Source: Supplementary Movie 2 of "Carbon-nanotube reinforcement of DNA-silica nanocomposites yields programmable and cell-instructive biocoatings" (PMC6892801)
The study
The authors make coatings for cell culture by using enzymatic DNA polymerization (rolling-circle amplification) to link silica nanoparticles and carbon nanotubes into a DNA network. They vary the ratio of the two particles and test how cells behave on or in the materials.

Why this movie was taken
It films human MCF7 breast cancer cells seeded on a vacuum-dried film of SC50 (silica to nanotube mass ratio 50:1, film about 7 µm thick). A companion movie shows the same cells on poly-L-lysine (PLL), a standard culture surface. The cells stably express the EGF receptor fused to eGFP, so green marks mainly the cell membrane. Magenta is the SC50 material in the paper's matching still image; the dye used in this movie is not stated. The pale spots, rings and larger bright bodies are not identified. Single panel, live confocal fluorescence imaging, 0 to 24 h after seeding, one frame every 36 min, 40 frames. Scale bar 50 µm; no clock is printed.

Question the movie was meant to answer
How do the shape, position and number of the cells on this film compare over the first day after seeding with those on PLL?

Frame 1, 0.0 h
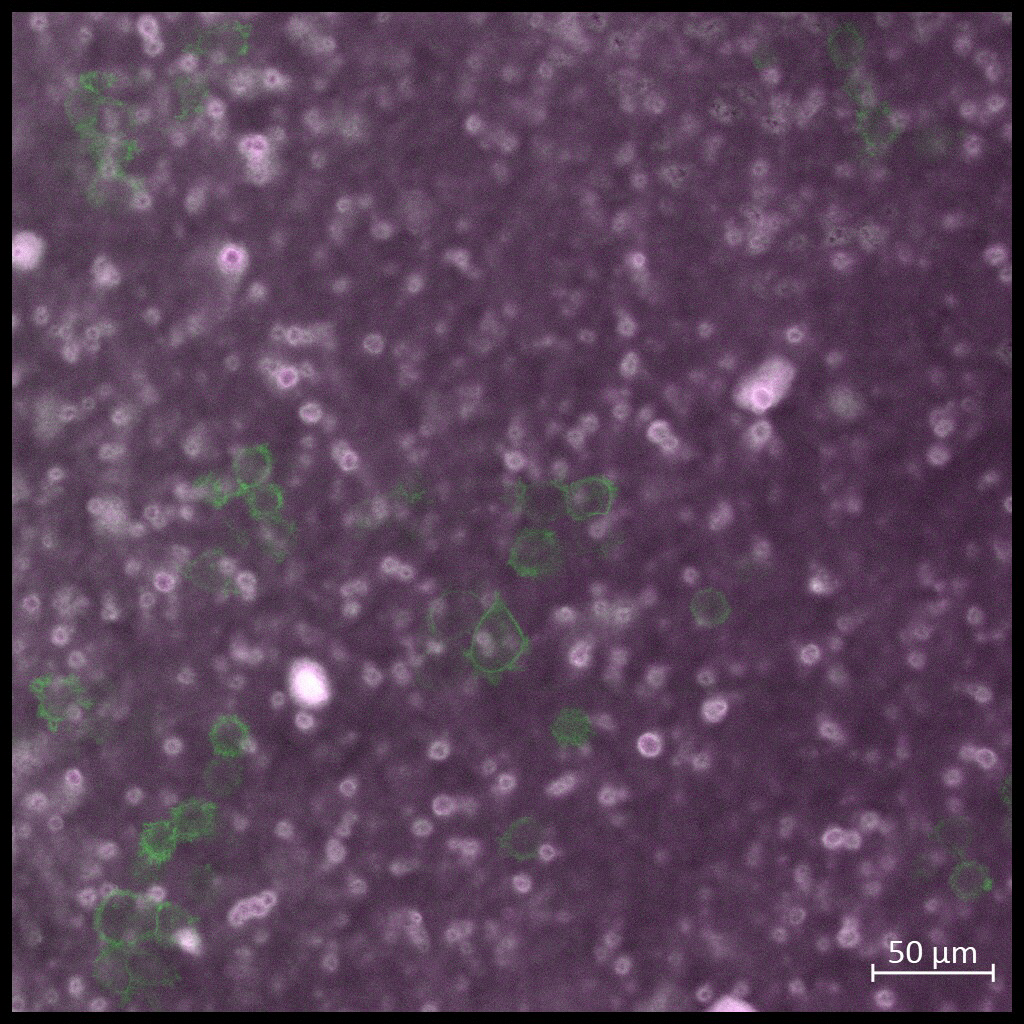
MCF7 cells are epithelial breast cancer cells that normally settle on a surface, grip it through integrins bound to adsorbed or secreted matrix proteins, and then use actin to spread. E-cadherin holds neighbours together, so on ordinary culture plastic they grow as flat islands. Here they meet a film of silica particles and carbon nanotubes held in a DNA network, and the movie asks whether it gives them enough grip to spread, move and divide compared with PLL. MCF7 typically needs a day or more to double, so cell number may change only modestly in 24 h.

At the start, the cells are at an early stage of attachment. EGFR-eGFP outlines about thirty cells clearly and roughly forty-five if the faintest are included, most of them compact and about 15–20 µm across, as expected when cortical tension still outweighs adhesion. Many have a frilled membrane with short projections, probably ruffles and filopodia testing the film, and one near the centre is already drawn to a point. Several sit in pairs or small clusters, though contact alone does not show that junctions have formed. Some appear as rings and others as faint or filled discs, probably because the optical section cuts them at different heights. The unlabelled-by-EGFR spots and bright bodies remain unidentified, so I do not count them as cells.

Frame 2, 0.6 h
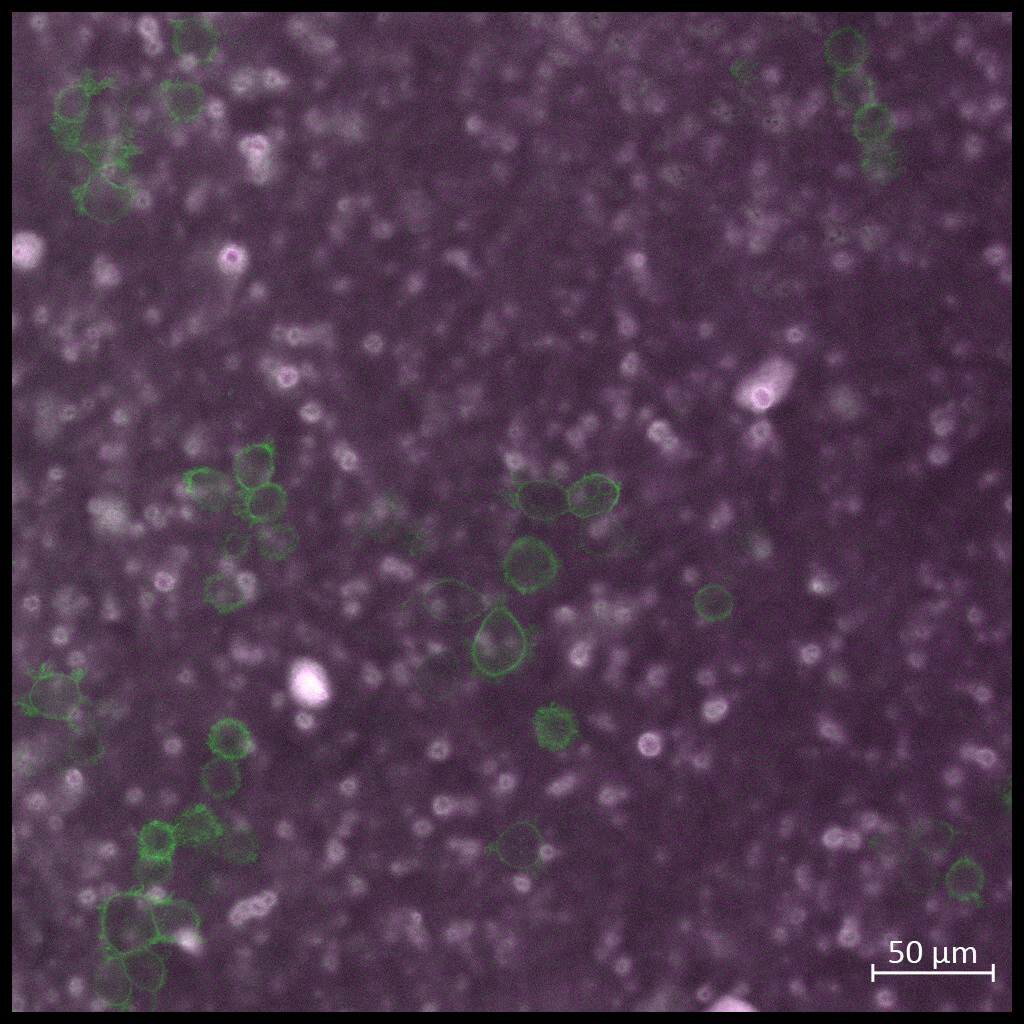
The cells are holding on without spreading much: after 36 min most bodies are still round and within a few micrometres of where they were, so cortical actomyosin tension probably still outweighs the pull of new adhesions. EGFR-eGFP now traces cleaner rings, and the cell that was drawn to a point near the centre is more egg-shaped. I would not read all of this as rounding up, because the film's spots have blurred too, suggesting that the optical section now lies higher, through cell bodies rather than their frilled undersides.

The cell at the left edge shows the arrangement best, with a smooth round body and several tufts of membrane reaching outward. These are probably actin-driven protrusions probing the film, though retraction fibres would look similar. Extra faint outlines beside several clusters, and a clearer chain of four at the upper right, are more likely cells entering the section than divisions.

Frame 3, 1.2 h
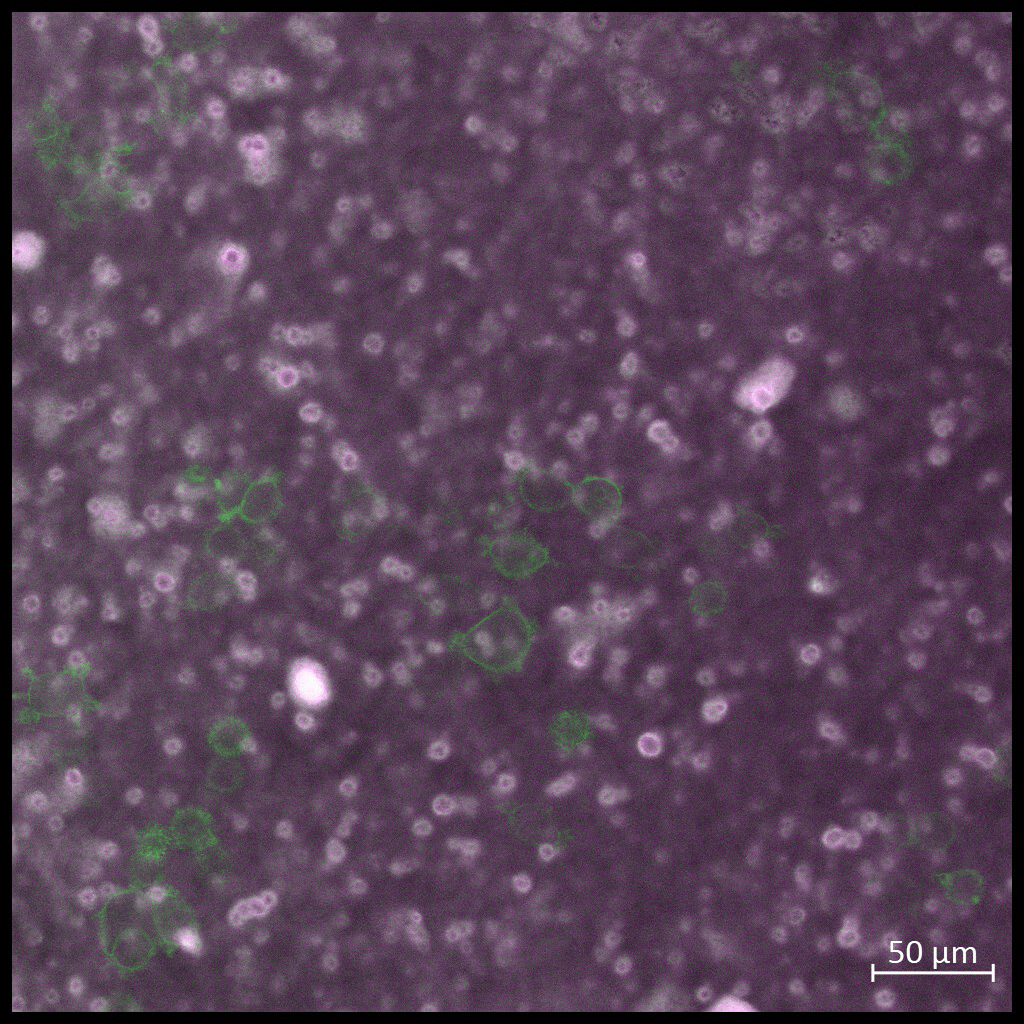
Some cells are starting to convert attachment into spreading, while others stay round. The pear-shaped cell near the centre has become a polygon about 30 µm across, its edges pulled taut between pointed corners. The round cell just above it has flattened into a spiky, angular shape. Corners like these suggest the membrane is anchored at a few sites while actomyosin draws in the edges between them, probably through integrin adhesions that this marker does not show. The film's spots are sharper again, so the section probably lies closer to the film, which may exaggerate the ragged undersides and dim the upper cell bodies. Nearby cells in the same section remain smooth rings, however, so spreading is probably uneven from cell to cell.

Cells also shift by several micrometres against stationary film spots. In the left-centre cluster they have rearranged, and EGFR-eGFP is brightest where they meet, consistent with two apposed membranes but not proof of junctions. Fainter or missing outlines do not show cell loss.

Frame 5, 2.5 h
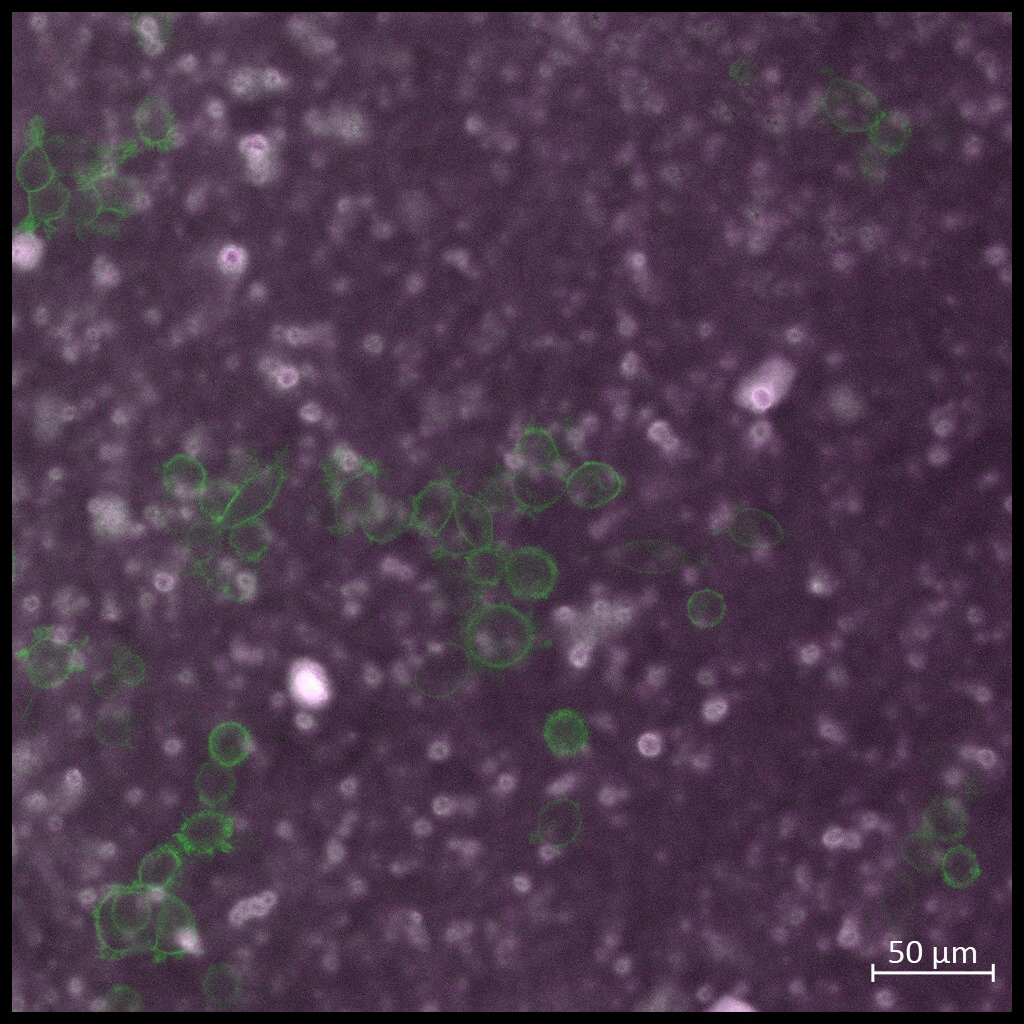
The cells' hold on the film looks dynamic and reversible, so spreading at 1.2 h was not a lasting commitment. The spiky cell near the centre was round by 1.8 h, while the film spots were still sharp, so its retraction is probably real: cortical tension overcame weak or short-lived adhesions. The polygonal cell below kept its corners until 1.8 h and is now a ring about 27 µm across, but the section seems higher again, so I trust that change less. At the left edge, a cell stretched out a tail and then rounded, leaving a thin strand where the tail had been, probably a retraction fibre.

Other cells still elongate: one in the left-centre cluster has become a spindle beside a bright shared border. More outlines complete the central chain, without a visible division. At lower left, a small ring about 16 µm wide straddled the lower edge of a larger cell at 1.2 h, lay wholly inside its outline by 1.8 h and has now moved about 18 µm inward. It matches a small neighbour that sat just below at 0.6 h, so a vacuole is unlikely: probably this neighbour crept over or under the larger cell, or is being engulfed. MCF7 undergo entosis mainly when deprived of matrix (PMC12524069), which poor early attachment could resemble, but one section cannot decide.

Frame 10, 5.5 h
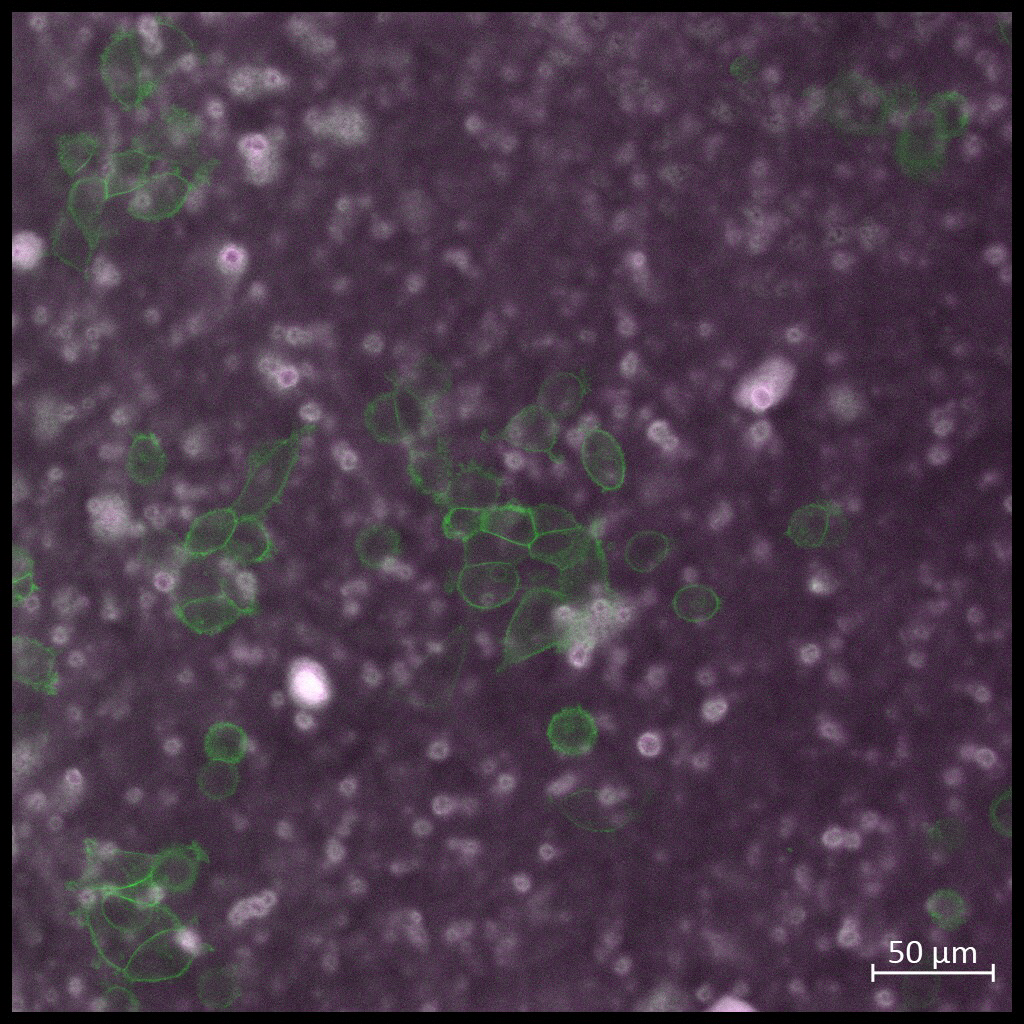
The cells now spread and gather into islands, so the grip that looked reversible at 2.5 h is holding better in many of them. The large central ring became angular again by 3.7 h, flattened into a broad polygon by 4.3 h, and ends as a wedge with a pointed rear beside the pale film aggregate. Its neighbours went from separate rings to a packed group with straight, shared EGFR-eGFP borders. That suggests adhesion to one another, probably through E-cadherin, as MCF7 do on plastic, though two apposed membranes would also look brighter.

Migration contributes: at lower left, a cell left the round pair above it by 3.7 h and joined the cluster, and the upper-left group moved inward by tens of micrometres. Spreading and contact remain uneven. The round pair and a lone cell below the centre stayed round throughout. Right of centre, an elongated cell overlapped two others in a row at 4.9 h; by 5.5 h the row has come apart, leaving that cell compact about 25 µm back and the other two as a doublet moving the opposite way. Contact there lasted barely an hour. No division is clear.

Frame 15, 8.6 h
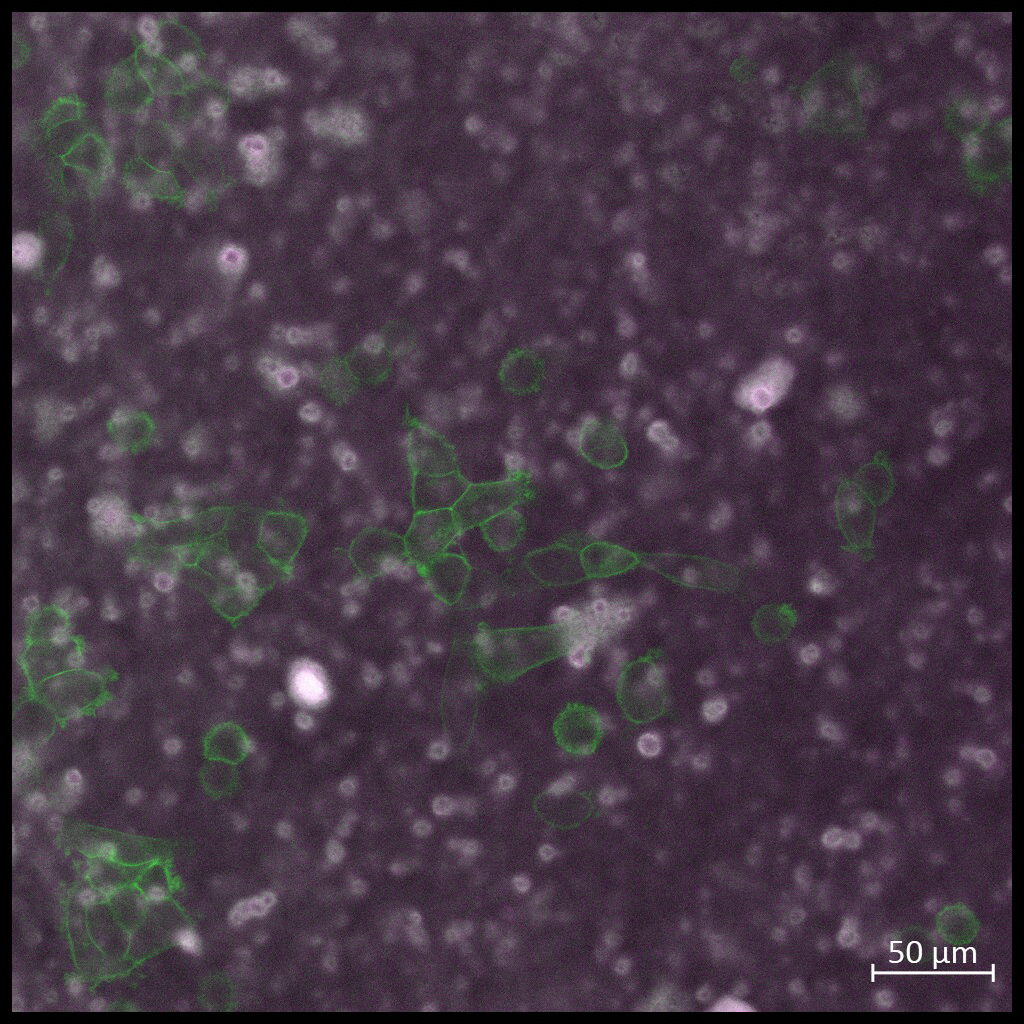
The cells are now balancing cohesion against traction: they stay in contact, yet their islands stretch, split and re-form within hours. The packed central group drew out into a chain by 6.8 h, then separated. Most of it compacted into a branched island with straight EGFR-eGFP borders, while other cells trail off beyond it and by 8.6 h abut a neighbour that changed from compact to a long spindle. Probably, weak E-cadherin junctions are pulled apart where cells crawl in different directions, so the shared borders at 5.5 h were not fixed.

The left-centre cluster did the reverse. Its spindle pulled in its long tip by 7.4 h, and the group closed into a flatter sheet, suggesting that actomyosin contraction and cohesion won there.

Some cells spread without help from neighbours. At the upper right, a cell left behind as its companions moved toward the field edge has flattened into a ragged-edged polygon of roughly 850 µm², up from about 550 µm² at 2.5 h. A cell that lay across the pale aggregate at 6.2 h crawled off its far side by 6.8 h, so grip there can be released.

The round pair and the lone round cell below the centre stay put and unspread, so contact alone does not trigger spreading. Another round cell moved about 30 µm without flattening. I see no clear division.

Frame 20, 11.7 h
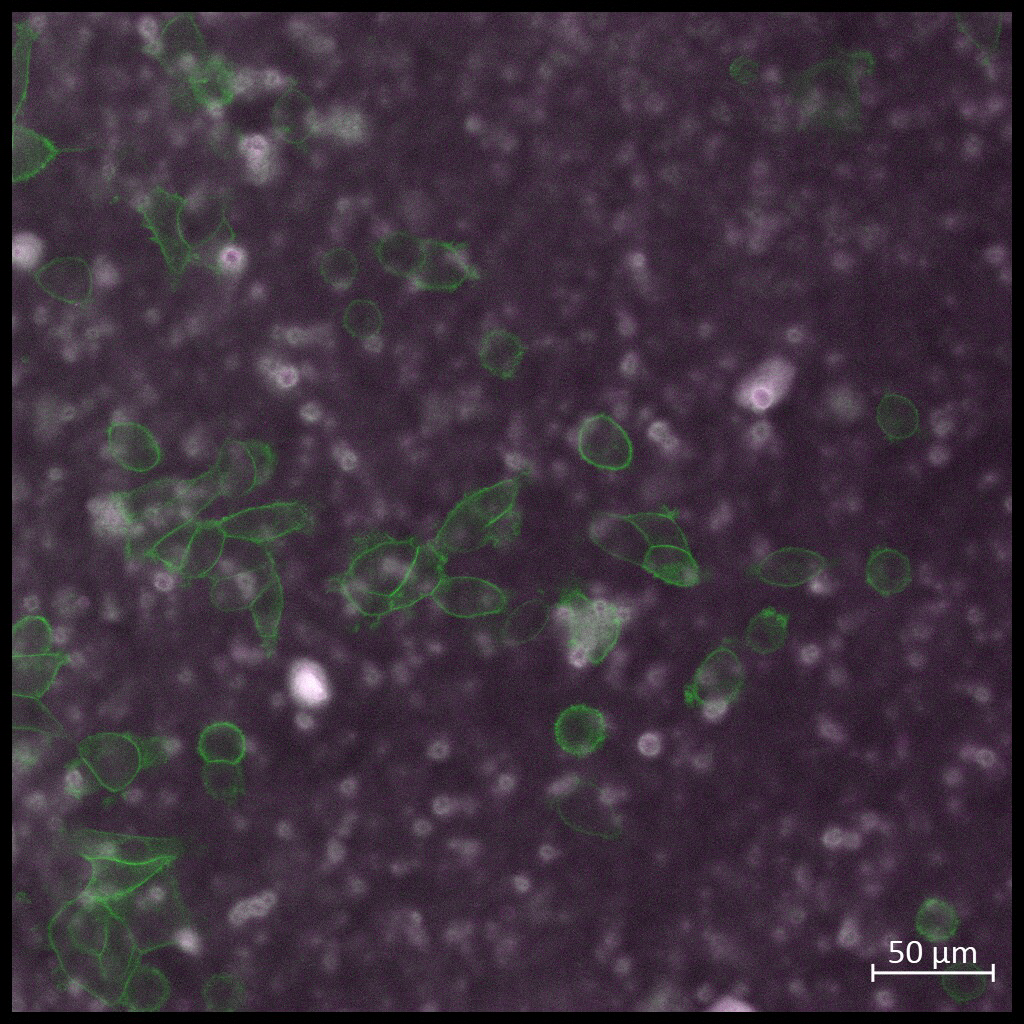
The cells' adhesions to one another are giving way as individual cells crawl off, and traction is now winning over cohesion in several groups. At the right, a touching pair stretches into a thin line by 10.5 h, parts by 11.1 h, and ends as two compact cells about 60 µm apart. Because two cells were present from the start, this is separation, not division. At the left edge, a cell elongates out of its group, breaks away by 11.1 h, then shortens into a broad polygon with a smaller outline beside it. The left-centre sheet also reopens, sending spindles outward, so its closure at 8.6 h was temporary.

The wedge-shaped cell narrows to a spindle, then shortens onto the pale aggregate by 11.7 h. Probably its rear adhesions released while its hold on the aggregate lasted.

The central island is pulled both ways: it withdraws its upward arm by 9.8 h and bunches its left side into a cluster with ragged, protruding edges, yet one cell stays stretched out on the opposite side and another juts below it. The round pair and the lone round cell remain in place. Cells leave the upper right edge, so the field count alone cannot measure growth, and I see no clear division.

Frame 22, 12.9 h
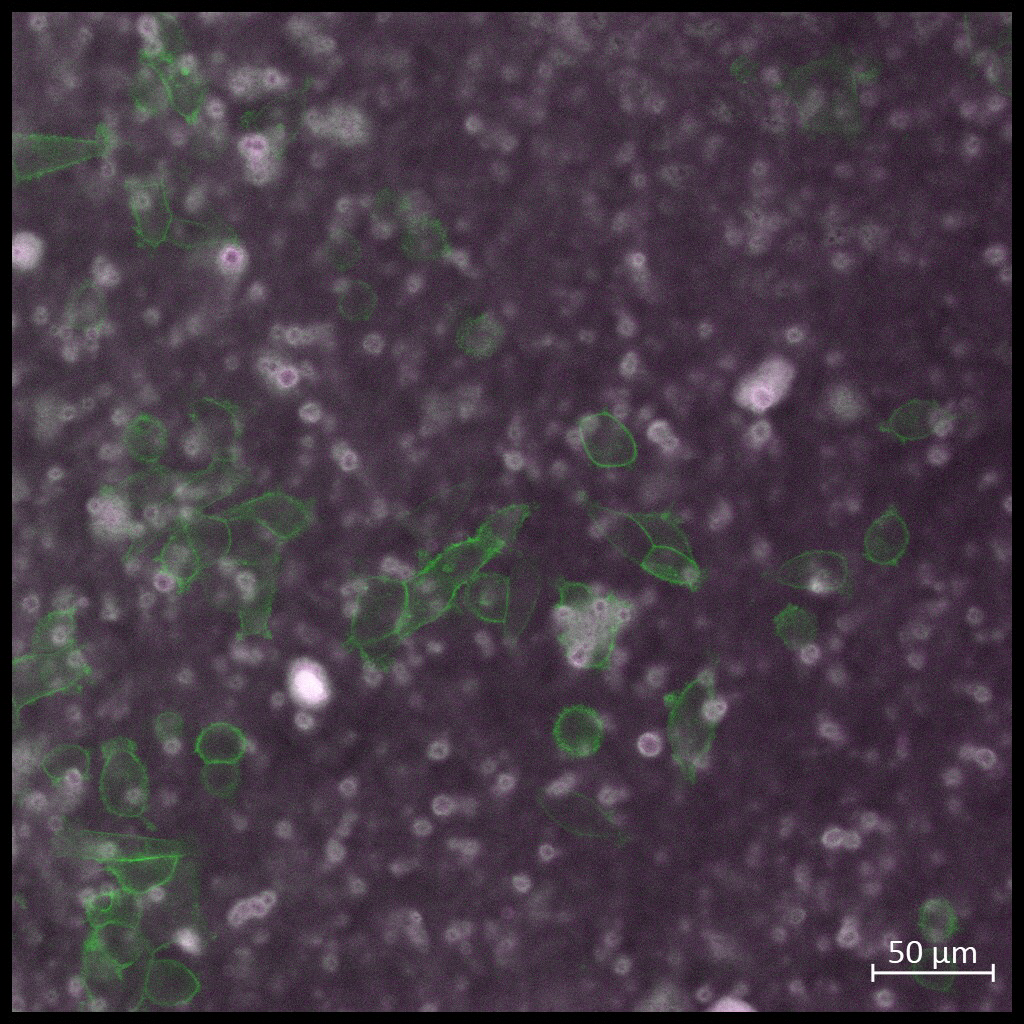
The cells are still cycling between compact and stretched shapes, and traction now reaches some that had been round. Below and right of centre, an oval cell becomes triangular by 12.3 h and a spindle about 40 µm long by 12.9 h. Two rounded cells near the right edge become lemon-shaped with pointed ends, so a compact cell can still polarise after half a day. The section lies closer to the film again, which explains some of the dimming, but not these directed extensions.

At the upper left edge, a cell advances about 20 µm along the path of its earlier thin process, ending in a broad tip, probably because actin-driven protrusion there gained enough grip to pull the body after it. The central island re-elongates into a strip while its cells keep shared EGFR-eGFP borders.

At lower left, the broad polygon narrows and separates from smaller outlines on either side. These were partly visible beforehand, so I do not call it division. The round pair and the lone round cell remain unspread.

